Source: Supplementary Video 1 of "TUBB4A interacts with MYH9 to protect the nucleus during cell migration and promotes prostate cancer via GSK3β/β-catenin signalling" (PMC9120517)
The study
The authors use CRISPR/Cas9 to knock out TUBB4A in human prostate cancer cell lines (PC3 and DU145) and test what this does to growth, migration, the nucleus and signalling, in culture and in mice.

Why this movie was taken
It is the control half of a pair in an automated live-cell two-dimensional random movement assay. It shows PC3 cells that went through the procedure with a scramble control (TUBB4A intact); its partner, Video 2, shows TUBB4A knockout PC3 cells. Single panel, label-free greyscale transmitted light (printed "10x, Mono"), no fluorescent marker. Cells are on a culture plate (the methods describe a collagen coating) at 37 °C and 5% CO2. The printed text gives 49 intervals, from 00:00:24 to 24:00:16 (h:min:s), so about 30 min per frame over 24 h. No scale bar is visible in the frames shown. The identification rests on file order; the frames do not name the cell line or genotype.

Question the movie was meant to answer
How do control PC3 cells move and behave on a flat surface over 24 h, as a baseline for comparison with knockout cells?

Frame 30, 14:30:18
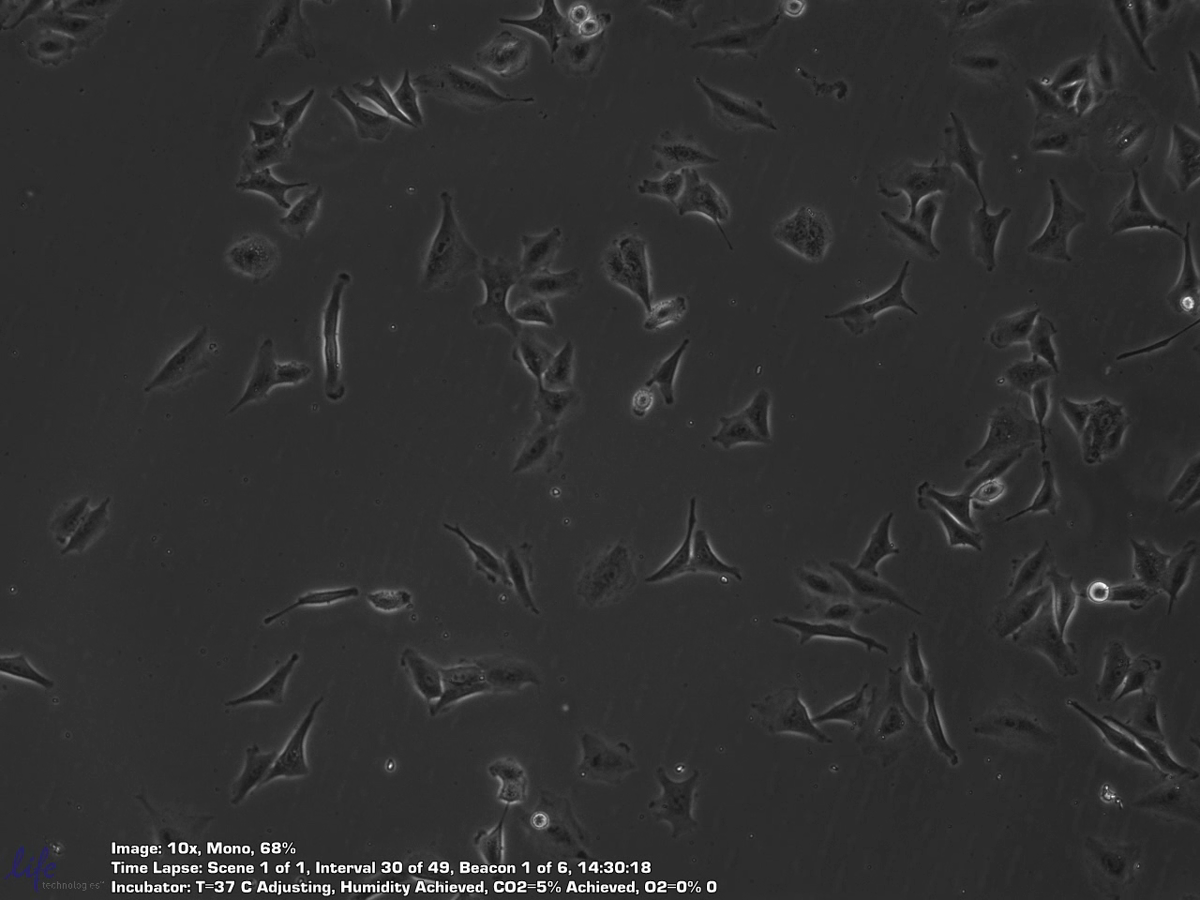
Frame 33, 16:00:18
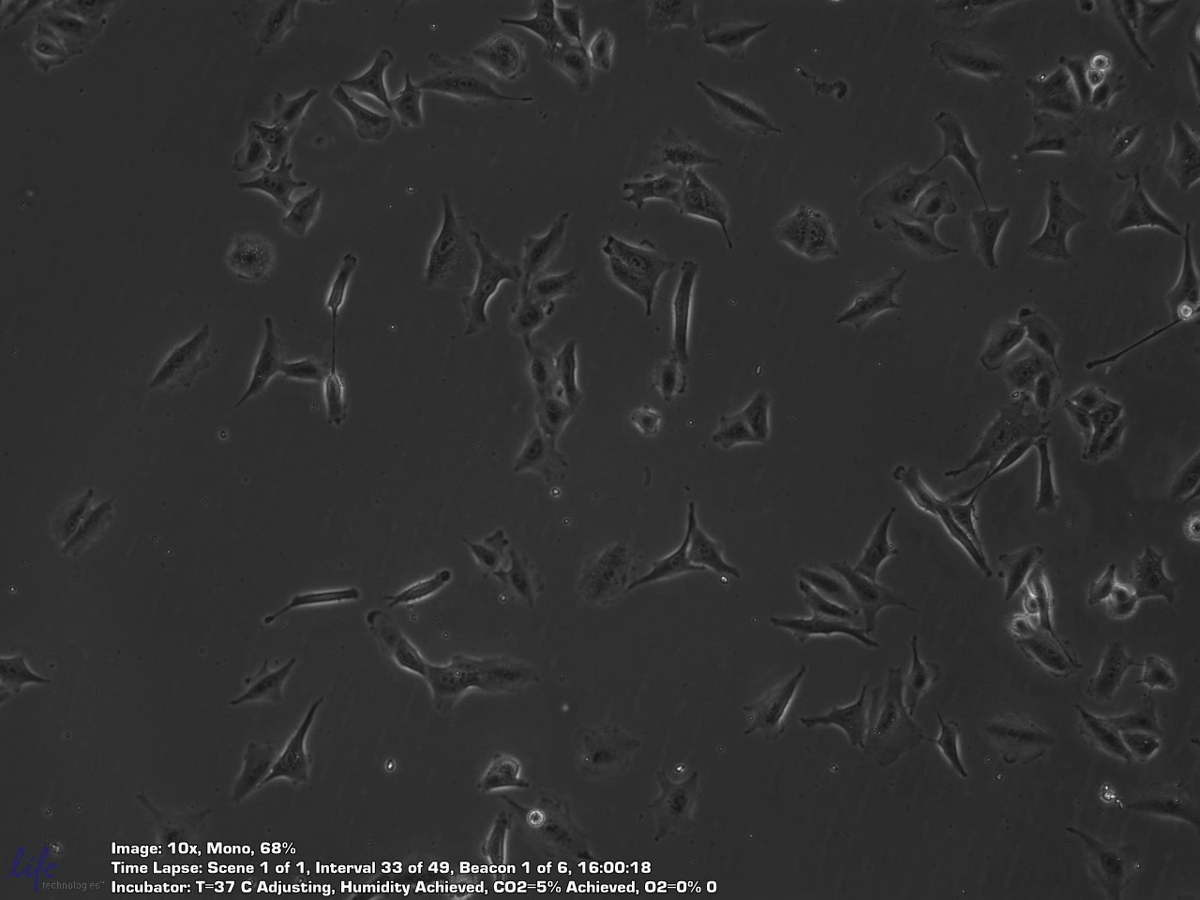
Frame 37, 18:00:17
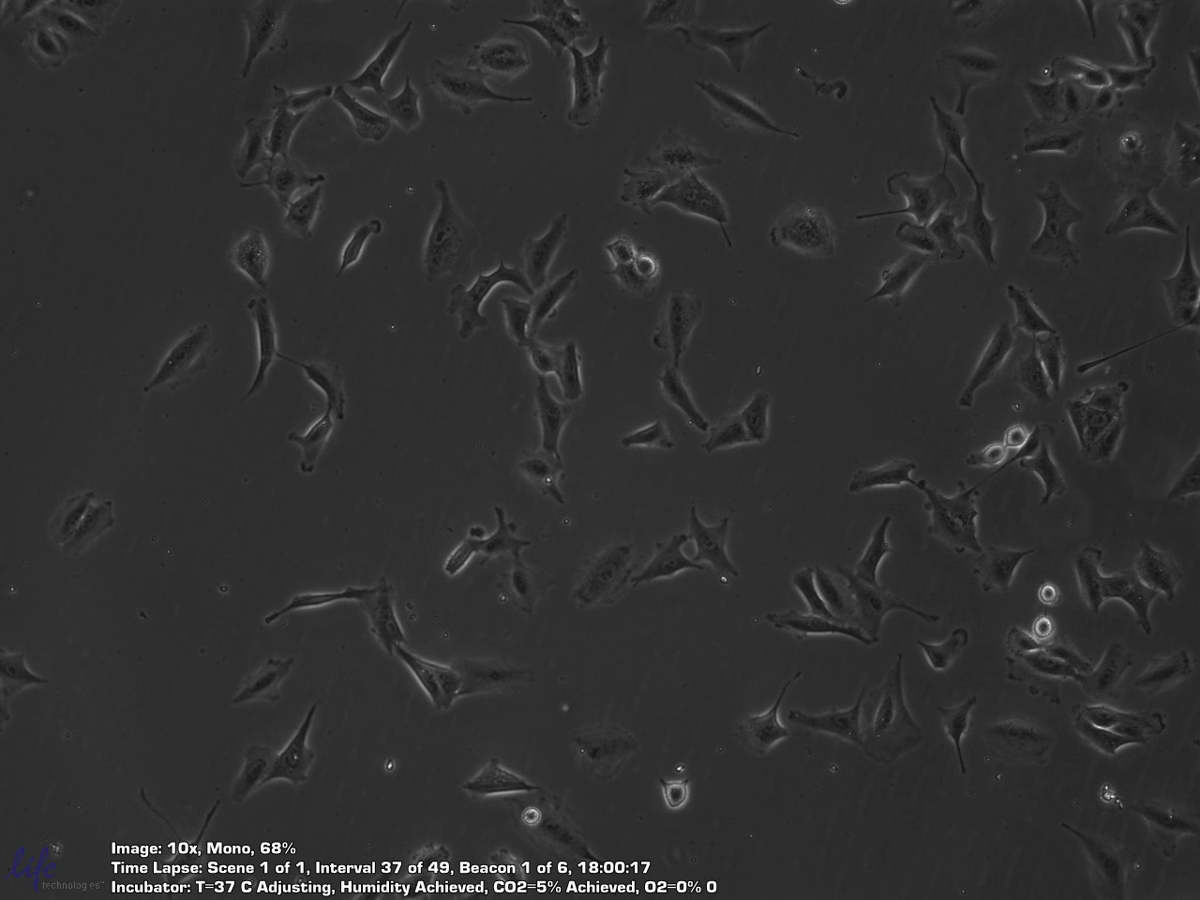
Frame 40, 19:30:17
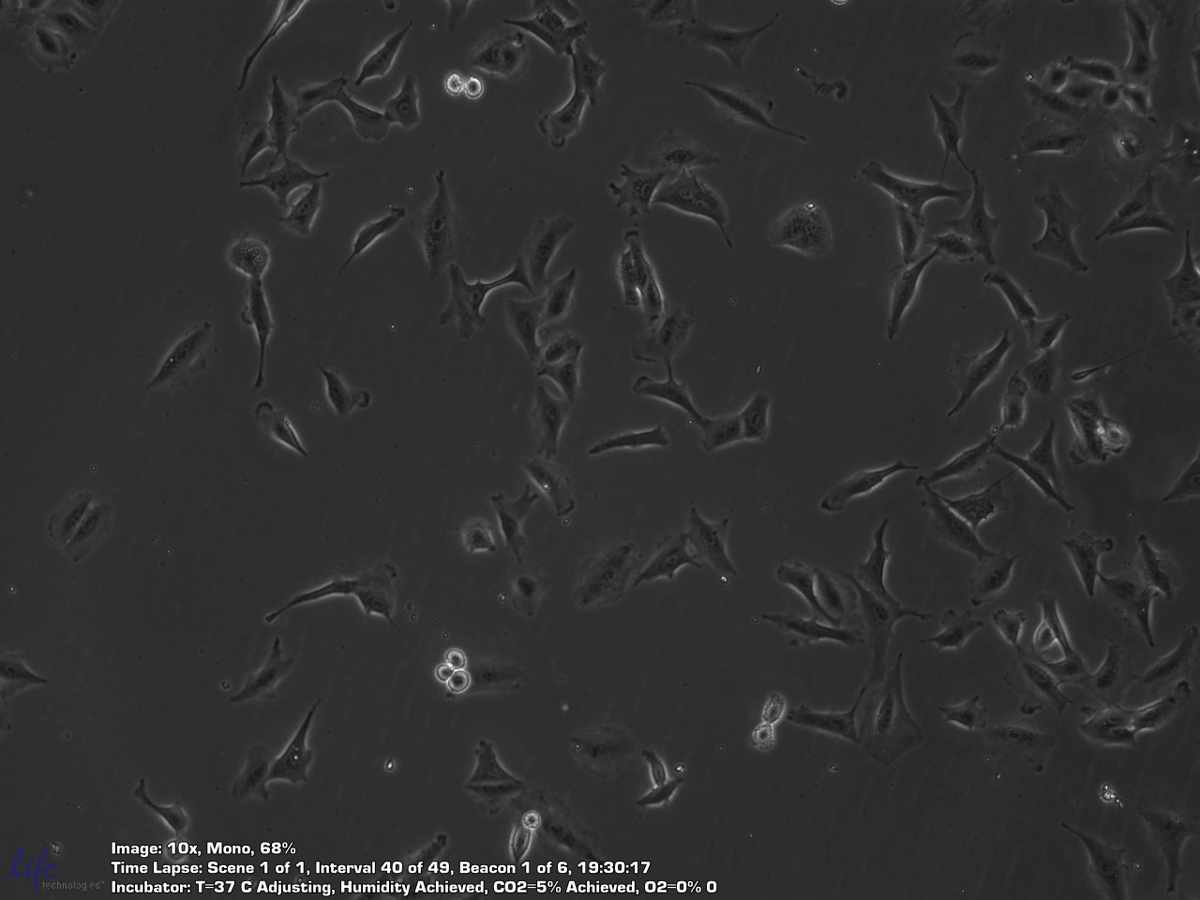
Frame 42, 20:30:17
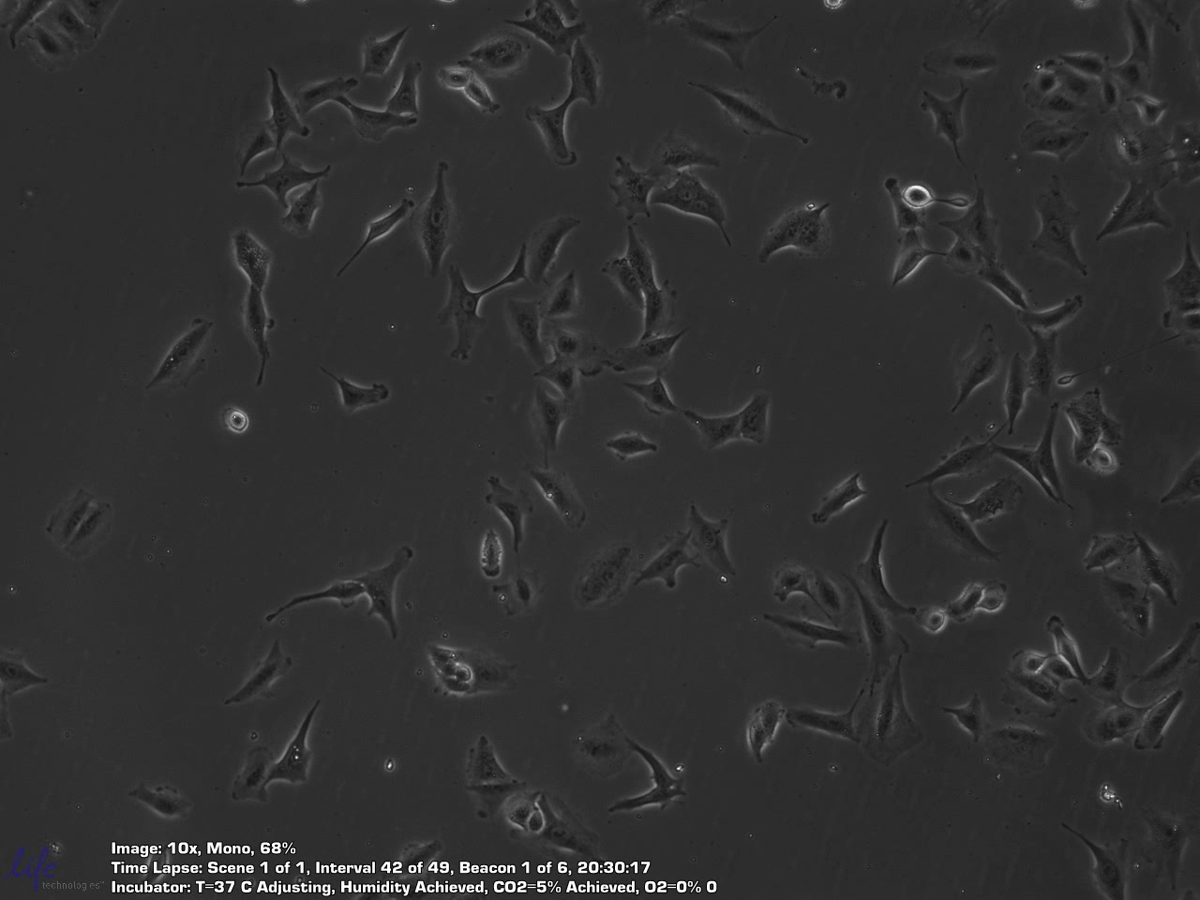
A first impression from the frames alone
The tip of a long process may be severed and then crawl as an anucleate fragment. Seen: the process is a long dark shaft with a club tip at 15:00-18:00. It thins to a thread at 18:30. By 19:00-19:30 mainly a small dart-shaped body remains at the tip's place. A body of the same size then appears progressively nearer the neighbouring spindles at 20:30, 21:00 and 21:30, while the cells around it move differently. Inference: the cell body pulled away, the adherent tip was pinched off, and the fragment stayed adherent and moved. Known: anucleate fragments of some cell types can polarise and crawl. The notes do not describe this event, and in the knockout comparison a tracker could count such a fragment as a cell.

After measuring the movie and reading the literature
Cell process tip creeps, apparently still tethered
In one prostate cancer cell, a long process emptied into a small teardrop-shaped tip that crept forward for about three and a half hours with a hair-thin thread visible behind it, so the movie does not show that the tip was cut off.

The central test, whether the thread reaches the teardrop without a gap, could not be completed: at frames 42-44 the stretch nearest the teardrop is no clearer than background. Nothing in the movie marks DNA or membrane, and the parent body is off the edge. What follows concerns one event.

Between about 10 and 22 h, a control PC3 cell at the right edge sent a process toward a neighbouring group. It entered as a broad slab and narrowed to a club-ended shaft. The shaft then emptied from the cell side, until a phase-bright teardrop of about 20 by 10 µm remained on a hair-thin thread. The first reader was right that a small body remained and moved: its front went from x = 1081 to 1030 px over frames 38-45, about 16 µm/h, while a fixed speck stayed put.

The cut is not supported. By eye a thread trails the teardrop in 8 of 8 frames. It beats parallel control lines in 20 of 20 segments at frames 38-41 and in 12 of 12 segments of the clean stretch at frames 42-45. Over the whole line at frames 42-45 only 4 of 24 segments pass, since the control lines cross cells. The thread also swings sideways by some 20 px while staying straight, which suggests a strand under tension; tension itself was not measured.

The timing is mixed. The tip moved at a similar pace before thinning, but stood still for about two hours and restarted as the shaft became a thread. That restart would also fit a release.

In the DU145 control movie one process does break: it beads, a gap opens, and its island moves only about 10 px in 5 h, toward the parent. In the PC3 knockout movie one nucleated cell carries a long thread. An exact repeat was seen in 0 of 3 movies opened, and no rate or genotype effect is claimed.

I favour stretching with delayed retraction, the tip advancing on its tether (about 65%, including a small whole cell with a tail), over a freed fragment (about 20%). The teardrop's end is unresolved, because it merges with neighbours at frame 46.

The paper uses these movies only for slower knockout movement, and Fig. S3A shows stills. Moving anucleate bodies and fragmentation of migrating cells are already described in blebbisomes and worm distal tip cells. What is left is a single, unmarked example of modest interest.

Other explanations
1. Pinch-off, then crawling as a fragment (about 20%). For: small body; restart of motion at f38 as the shaft thinned; untestable segment next to the teardrop at f42-44. Against: visible thread in 8 of 8 frames, swinging as a straight line. In Video 3, where 1 process does break, one middle segment of the thread falls from 13.4 (f36) to 0.2, -0.2 and 0.5 (f47-49), and the island moves about 10 px over 5 h, towards its parent. That comparison is weak: the fitted line lay at the edge of its search range and the last segment read near zero even before the break.

2. Small whole cell with a compressed nucleus, the thread being its tail (about 20%, counted inside the tethered explanation). For: a broad body entered at f22-25; 1 nucleated cell in Video 2 has such a tail. Against: by hand estimate from a check the teardrop has roughly a quarter of a rounded daughter's volume, and no nucleus is resolved. Not excluded.

3. Pulled by a neighbour (about 10%). For: contact from about f42-43, and fastest motion at f43-45. Against: it was already advancing at f38-41 with a visible gap.

4. Thread is a video-compression ghost or a trail left on the plate (about 4%). Against: the line rotates and strengthens again at f45-46.

5. Debris or drift (about 1%). Against: continuous shape change from the shaft; stable speck.

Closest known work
Nearest opened: PMC11906356 (keyword passages). Blebbisomes are anucleate bodies averaging 10 µm, up to 20 µm, released by motile cells and moving independently. Same: size class and movement. Differs: released and blebbing; here a thread is visible, and neither blebbing nor absence of a nucleus is shown. It also describes migrasomes, which form by ballooning of thin retraction fibres, are much smaller and do not move.

PMC10723291 (keyword passages opened): C. elegans distal tip cells lacking Rac-pathway genes fragment while migrating, and the enucleate patch can lead a gonad branch. Same: a smaller body from a migrating cell. Differs: mutant cell in an animal, proven fragmentation, nucleus marked.

Not opened, abstract only: PMC3522597 (CD82 cells with elongated tails and deficient retraction); PMC7500557 (nucleus may be dispensable for 1D and 2D migration).

Left as new: only one unmarked PC3 example of a tip moving while a thread is still visible. The searches cover titles and abstracts only, so absence is weak evidence.

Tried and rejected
- Drift or debris: rejected by the fixed speck.
- First whole-line thread test: z-scores of 2-3 even with no thread, so not used. Frame 10 (and less so 11) gave anomalous values.
- Whole-line test at f42-45: 4 of 24 segments passed; reported as against, though control lines cross cells.
- Thread-free control: mean 0.48 but 95th percentile 3.51, so the thread's 2-3 grey levels do not stand out against it taken over the whole line.
- Thread at f47-49: contrast patchy (-0.1 to 4.3), so only 'part persists' is kept.
- Segmentation of the teardrop caught only its rim; size is by eye.
- Earlier wording that tip motion was continuous was withdrawn, since the tip stood still for about 2 h.
- Worm-like rods in Videos 3 and 4: some appear briefly and drift, others sit unchanged; look like debris.
- First crop was on the wrong cells.
- No calls remained for a cleaner thread test near the teardrop.

